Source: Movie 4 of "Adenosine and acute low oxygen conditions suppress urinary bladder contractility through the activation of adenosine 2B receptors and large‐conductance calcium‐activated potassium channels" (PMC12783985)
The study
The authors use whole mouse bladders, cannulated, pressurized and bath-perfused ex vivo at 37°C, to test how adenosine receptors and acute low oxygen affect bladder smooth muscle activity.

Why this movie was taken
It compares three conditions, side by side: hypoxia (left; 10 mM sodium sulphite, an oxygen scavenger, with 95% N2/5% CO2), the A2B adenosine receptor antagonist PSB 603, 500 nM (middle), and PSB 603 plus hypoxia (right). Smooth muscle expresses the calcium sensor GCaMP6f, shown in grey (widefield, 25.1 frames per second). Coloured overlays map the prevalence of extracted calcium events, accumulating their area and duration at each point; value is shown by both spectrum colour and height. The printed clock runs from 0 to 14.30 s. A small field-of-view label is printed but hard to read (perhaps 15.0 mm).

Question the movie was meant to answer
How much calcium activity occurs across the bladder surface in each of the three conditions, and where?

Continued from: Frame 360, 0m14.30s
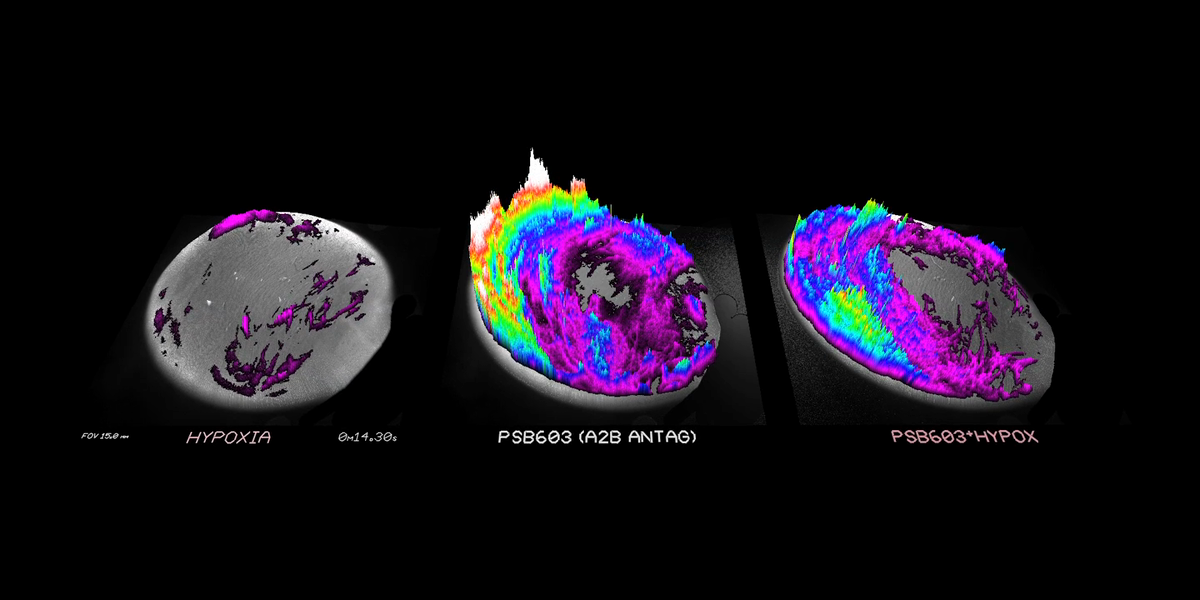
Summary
The detrusor works as interlacing bundles of electrically coupled smooth muscle cells. In other work, action potentials admit calcium through L-type channels and pass between cells through gap junctions, and interstitial cells do not appear to pace the bladder (PMC13134435). A2B receptors typically raise cAMP, and mice lacking them have overactive bladders (PMC11555164). With PSB 603 alone, GCaMP6f events marked one flank within the first 0.1 s, so that muscle was probably already firing. They filled curved tracts, often from both ends, and touched somewhat over half of the wall by 3.3 s and three quarters by 5.1 s. The same flank refired from about 5.2 and 10.3 s. With hypoxia added, early flank strips paused, then parallel tracts recruited much of the wall from about 3.5 to 5.1 s. After a lull from about 5.8 s, firing returned at the upper margin at about 8 s, beside the centre at 8.5 s, at the flank hotspot at 9.7 s and at the flank edge at 11.3 s. It then returned to the upper margin at 13.1 s and beside the centre at 13.5 s. Under hypoxia alone, bundles fired in scattered patches, including a marginal group at 6.0 to 7.6 s, without recruiting the wall. Regional recovery of excitability probably set these bursts.

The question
The movie answers this partly. By 14.30 s, events have touched about 87% of the visible wall with PSB 603 alone, with the highest value on one flank. PSB 603 plus hypoxia is intermediate at about 71%, with the same flank active and a larger event-free region in the centre and toward the opposite side. Hypoxia alone is lowest at about 18%, in marginal and scattered patches. The ranking is visible at 3.31 s and clear at 7.97, 11.27 and 14.30 s. This fits A2B signalling mediating part of the hypoxic restraint, but does not prove it. This movie has no untreated control, each condition is one short recording, and bursts make totals depend on timing. The study's other recordings, of bladders that look different, help. An untreated bladder was active over nearly all its wall by the end, so wide activity under PSB 603 need not mean stimulation. The adenosine analogue CADO left only scattered patches, much as hypoxia does here. With PSB 603 present, CADO no longer did so but forskolin still did, which fits a route through A2B and cAMP.

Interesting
First, the same flank dominates both A2B-blocked conditions but is nearly silent under hypoxia alone, although the peak sits at its upper edge with PSB 603 and lower down with hypoxia added. It may hold easily excited or strongly A2B-restrained muscle. I am moderately confident of the pattern, less of the cause. Repeated recordings across bladders, with receptor mapping and A2B knockout in smooth muscle, would test it.

Second, activity repeatedly curves around a central patch, which shrinks but never fully fills in either blocked condition. Bundle layout, low excitability or weak coupling could explain this. Poorer detection is less likely, since small events register within the centre in the combined condition and the untreated recording has events across its middle. My confidence in any one cause is low. Local electrical stimulation there, followed by imaging of fibre direction and gap junctions, would separate them.

Third, individual regions refire roughly every 5 s in both blocked conditions: the PSB 603 flank at about 5.2 and 10.3 s, and the combined tract beside the centre at about 3.6, 8.5 and 13.5 s. Neighbouring regions fire in turn within that period. Low oxygen may therefore leave the recovery time of this muscle unchanged once A2B is blocked. Confidence is low, with only two or three bursts per region. Longer recordings of non-accumulated calcium, with paired pacing at varied intervals, would separate refractoriness from competing start sites.

